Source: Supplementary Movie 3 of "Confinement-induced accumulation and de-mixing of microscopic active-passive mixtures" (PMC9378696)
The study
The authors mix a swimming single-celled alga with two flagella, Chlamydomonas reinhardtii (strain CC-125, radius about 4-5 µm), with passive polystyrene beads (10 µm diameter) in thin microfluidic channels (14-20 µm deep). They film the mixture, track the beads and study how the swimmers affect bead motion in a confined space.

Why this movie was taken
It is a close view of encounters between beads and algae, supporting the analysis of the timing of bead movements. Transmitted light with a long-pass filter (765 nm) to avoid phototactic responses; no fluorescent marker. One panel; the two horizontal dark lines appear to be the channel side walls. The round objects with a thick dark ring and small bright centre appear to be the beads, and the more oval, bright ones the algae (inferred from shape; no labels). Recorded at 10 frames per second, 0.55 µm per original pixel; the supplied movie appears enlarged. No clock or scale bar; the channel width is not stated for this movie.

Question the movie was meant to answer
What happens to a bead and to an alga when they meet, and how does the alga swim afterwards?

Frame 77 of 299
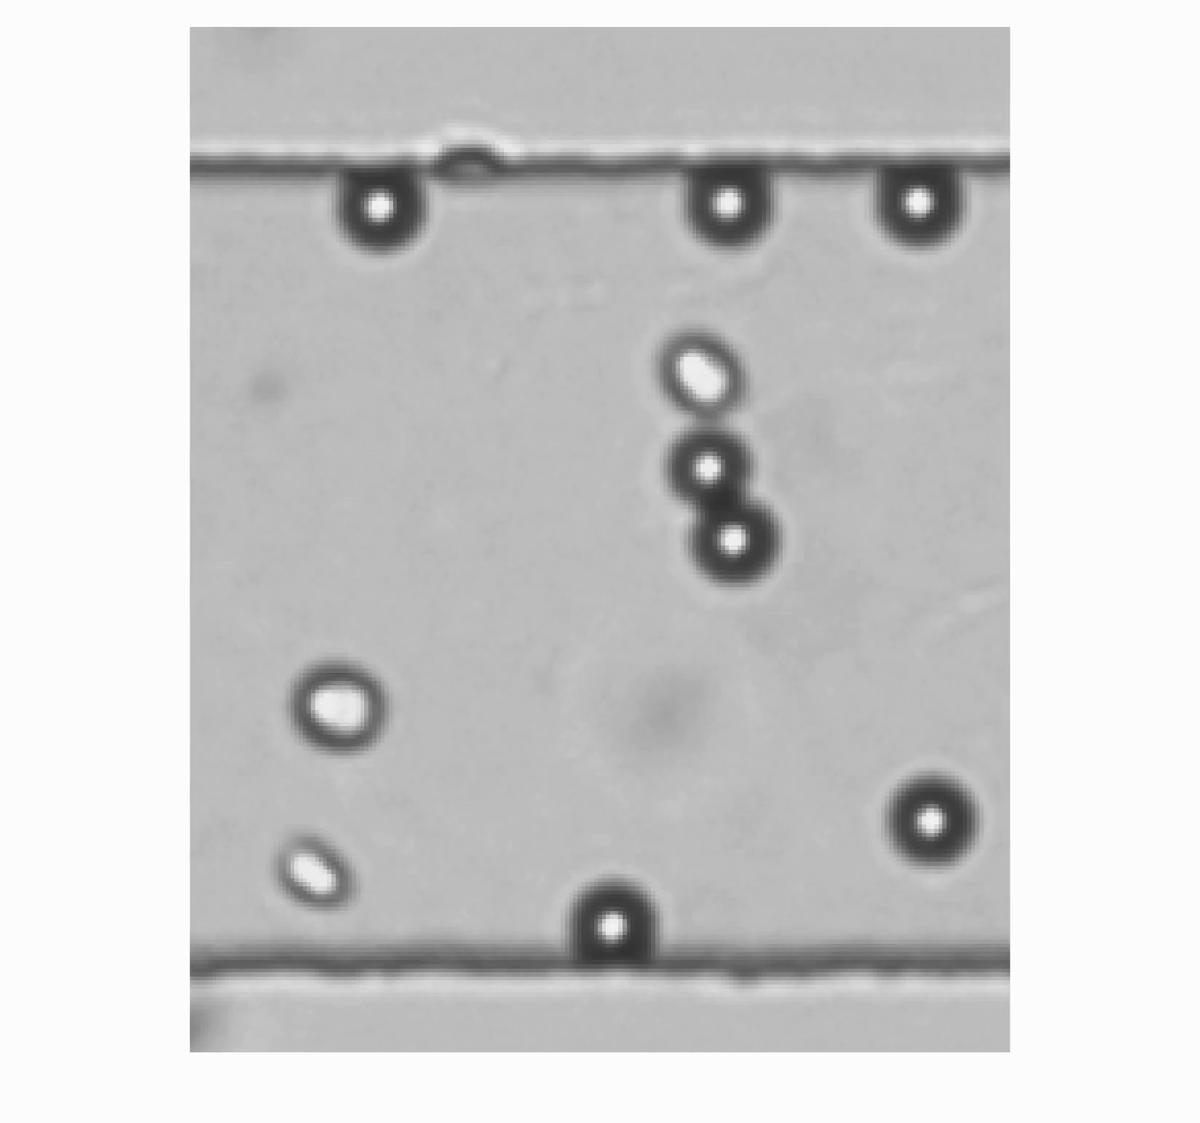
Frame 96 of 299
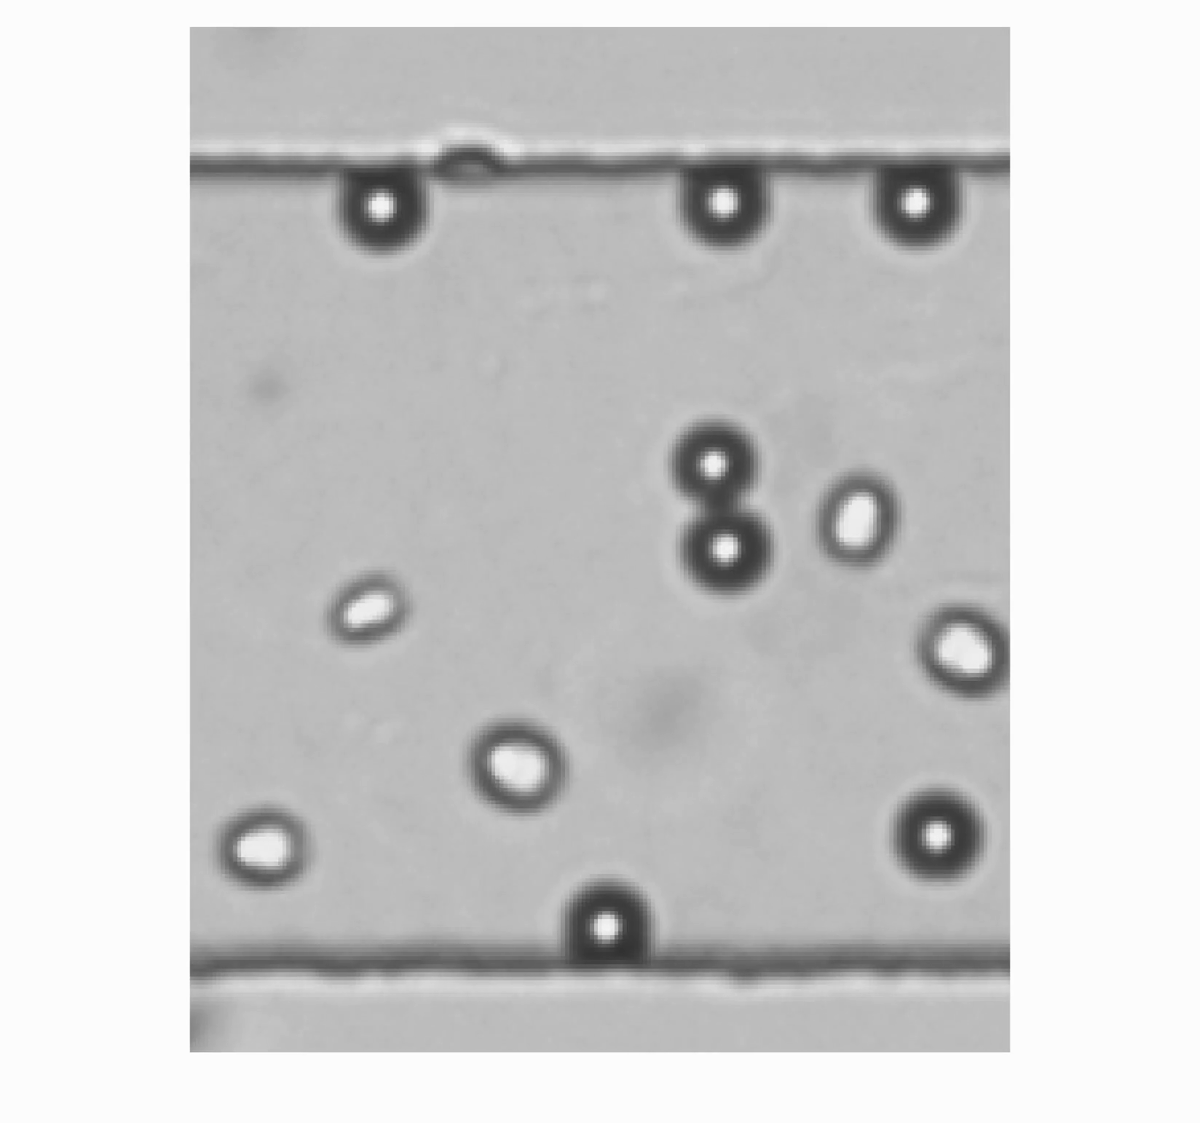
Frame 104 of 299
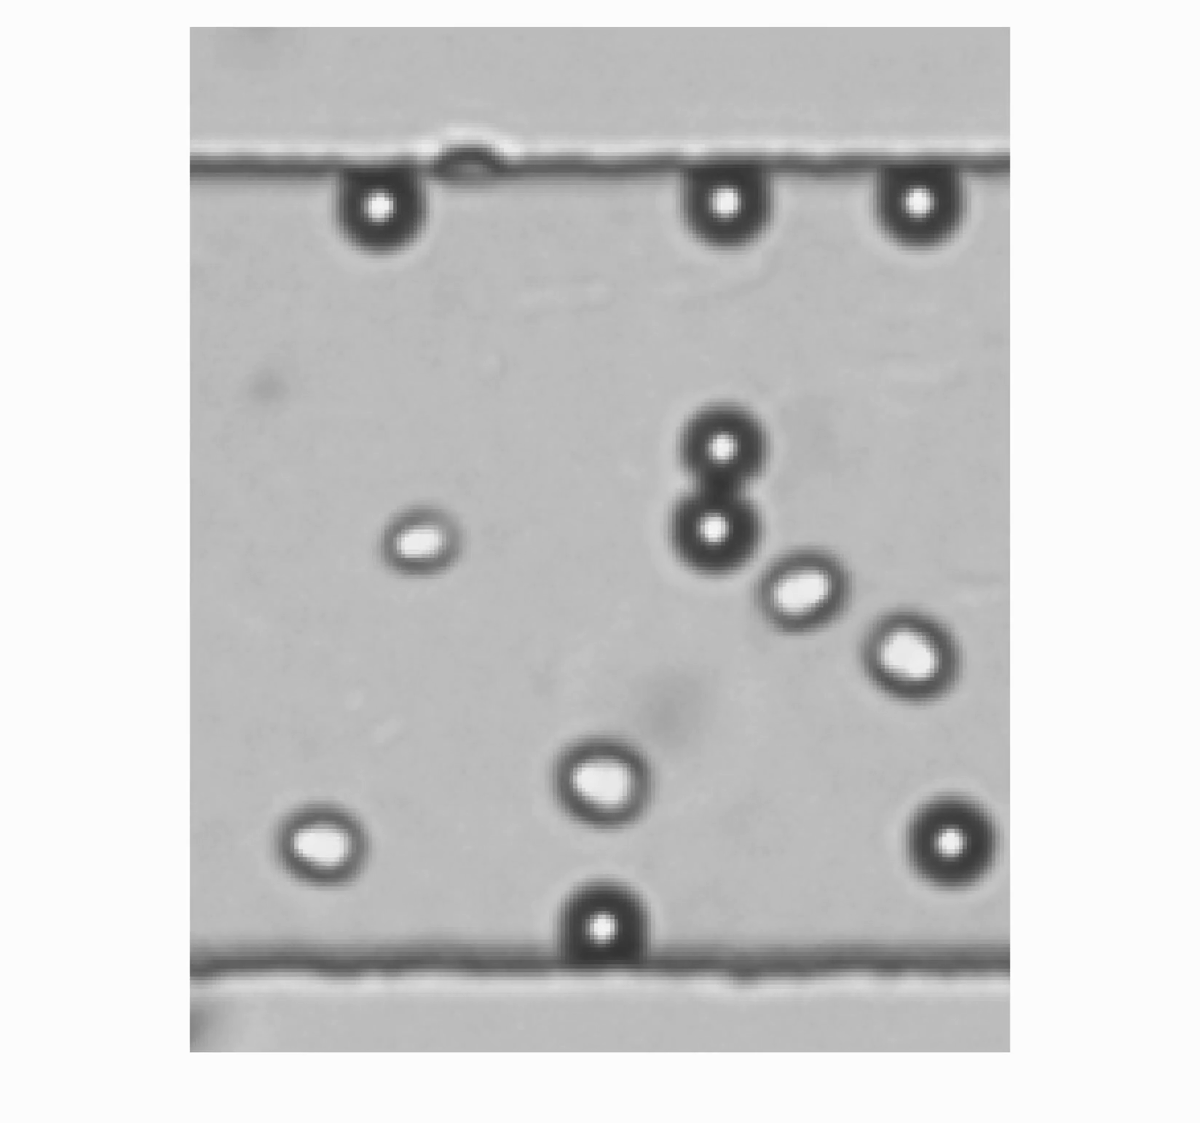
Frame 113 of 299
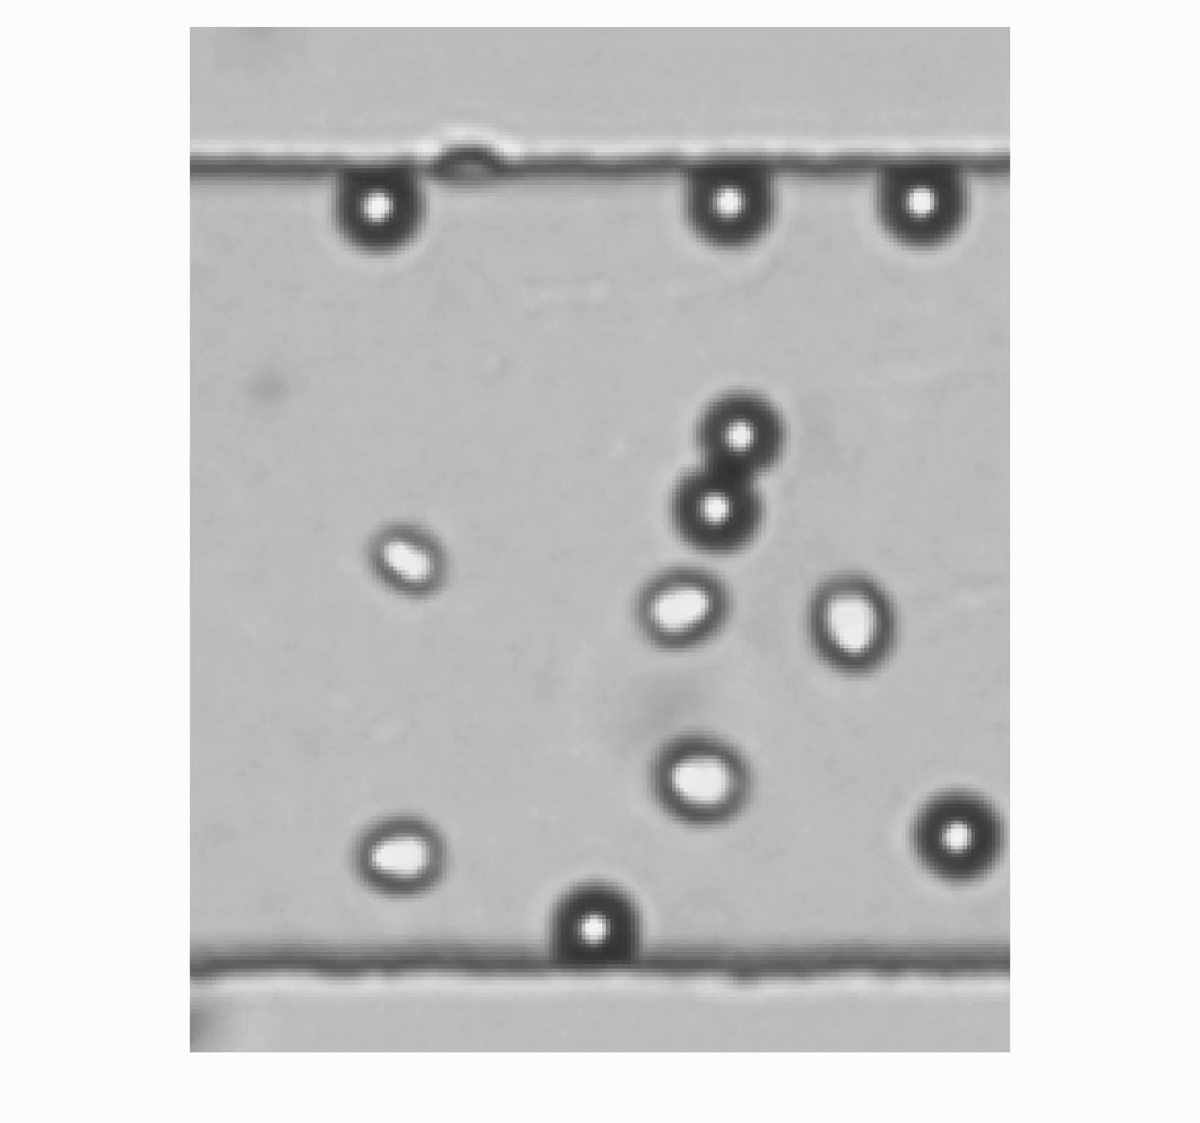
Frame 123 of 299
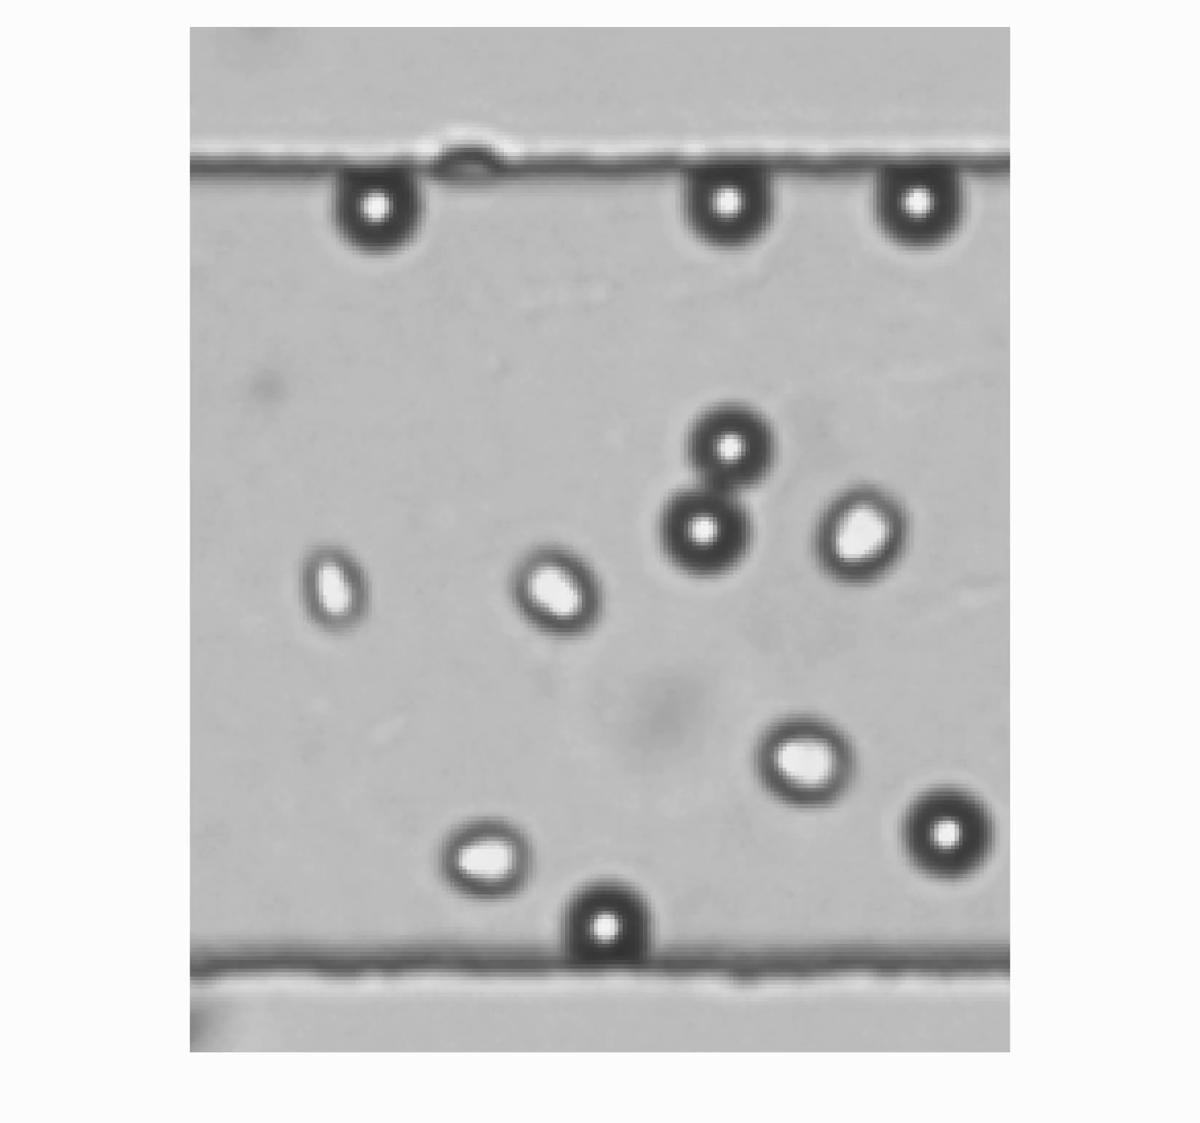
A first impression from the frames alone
The narrow alga appears to switch turning handedness and then keep the new sense. Seen: it veers clockwise off the far side wall (about frames 69-96). The sampled positions then fit anticlockwise motion through repeated loops and the 100 degree turn before it leaves (about frames 96-143), with no bead nearby. The larger cells tend to keep one sense. Inference: a small body may be able to roll about its long axis in the shallow gap, so its stronger flagellum changes side and the path flips, while larger bodies are roll-locked. A spontaneous switch in flagellar dominance or a kick from the passing largest alga near frames 94-96 are alternatives. The notes attribute the loops to unequal beating but do not mention a switch of sense.

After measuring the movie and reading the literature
One small alga reverses its turning direction
One of ten tracked algae, a small one that had been weaving both ways, slowed and then swam two tight anticlockwise loops far from any bead; why it did so cannot be seen, and many algae in a second movie also turn both ways whatever their size.

What cannot be tested comes first: flagella and eyespot are not resolved, so no roll or change of dominant flagellum can be tied to the switch. The one wider check of the size idea, in Movie 2, came out against it.

What is seen is one event in one small alga, followed in every frame from 34 to 145. It curves clockwise by about 190 degrees until frame 95, wavers, slows to 8 µm/s at frame 102, then turns anticlockwise by about 740 degrees in frames 105-131, reaching 8.4 rad/s in two tight loops. Bead jitter is at most 0.1 µm, so the motion is real.

The first reading needs three corrections. The earlier sense was not steady: clockwise, anticlockwise in frames 49-64, then clockwise again. The sustained reversal starts near frame 105, when the nearest cell is 35-43 µm away, so a kick is unlikely. And the new sense is interrupted in frames 131-134, with a large cell about 12 µm away, so the last turn may be disturbed.

Away from beads, 1 of 10 tracks turned more than 60 degrees both ways at both smoothings, and 0 of 7 larger tracks did. Only this small cell has a long bead-free track, so the contrast rests on one animal. In Movie 2, 20 of 58 cells turned more than 180 degrees both ways, with no relation to size (Spearman -0.01). That movie is coarsely sampled and contacts were not excluded, but it makes ordinary variable turning more likely. No random-turning null was run.

The half-roll idea is not supported. A pure flip should mirror the curvature; here the rate rises several fold. Body shape and brightness show no roll signal, and the spectrum is not dominated by a roll frequency. A change of beat or yaw bias fits better, but is inferred.

The source paper uses this movie for repeated bead encounters and says a colloid can alter a cell's motility. I found no mention of turning sense there; Figs 3 and 4 were not opened. The nearest work opened, PMC8758135, reports that smaller confined cells roll and wobble, larger ones do not, and that a cell can switch beat type. PMC9683786 reports confined circling whose population sense depends on light. What is left as new is one within-track reversal in one cell. I rate it a new case of a known kind, of low interest.

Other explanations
1. Half-roll flip (first reader), ~0.15: for, small body and earlier alternation; against, a pure flip predicts equal and opposite curvature but the rate rises several fold, no roll signal, no size trend in Movie 2.
2. Spontaneous change of flagellar dominance without roll: indistinguishable here, counted within the 0.55.
3. Surface contact, brief sticking or mechanosensitive response, ~0.15: for, slow point at frame 102 and tight loops; against, speed is mostly 19-34 µm/s in the loops, unlike a pivot.
4. Kick from a passing cell, ~0.05 for the main reversal (nearest cell 35-43 µm); plausible for the turn at 134-139.
5. Random persistent turning, ~0.10: not excluded; Movie 2 makes it more credible.
6. Tracking artefact: rejected (no gaps, small jitter).

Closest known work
Nearest: PMC8758135 (opened). Chlamydomonas in 10 µm chambers: smaller cells (~9.9 µm) spin and wobble and often switch between asynchronous and paddling beats; larger (~12.3 µm) swim planar. Same: size-dependent rolling and beat switching within a cell. Left as new: only a within-track reversal of turning sense in one cell; the passages read do not describe one.
PMC9683786 (opened): single confined cells circle, mostly anticlockwise in red and clockwise in white light, from flagellar asymmetry. Differs: population sense under changed light, wall following.
PMC7617974 (opened): 1-2 Hz roll; reversible sign of flagellar dominance proposed. Differs: free swimming, model-based.
PMC11140416 (opened): synchros and wobblers by size; switching between synchronous and asynchronous motion never observed, which speaks against easy beat switching under strong confinement.
PMC4992151 (opened): same line of work, 26 µm chamber, bead entrainment; no turning sense in the passages read.
PMC7616080 (abstract only): ptx1 mutant switches beat state stochastically.

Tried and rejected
Automatic reversal counter (60-deg hysteresis) returned none for any track, including this visible reversal: it failed its positive control through a coding error and is discarded; the maximum-run values are independent of it. Area, axis lengths and brightness as roll signals: no step or clear rhythm. Turning-rate and speed spectra: no dominant roll peak; filtering biases the low-frequency speed peaks. First Movie 2 tracking broke tracks and was replaced; pooled heading totals in a check discarded for aliasing, only steps under 1.6 rad used in a check. Small track 8 turns both ways (+129/-151 at one smoothing, +88/-110 at the other) but mostly beside beads, so it is not a replicate.

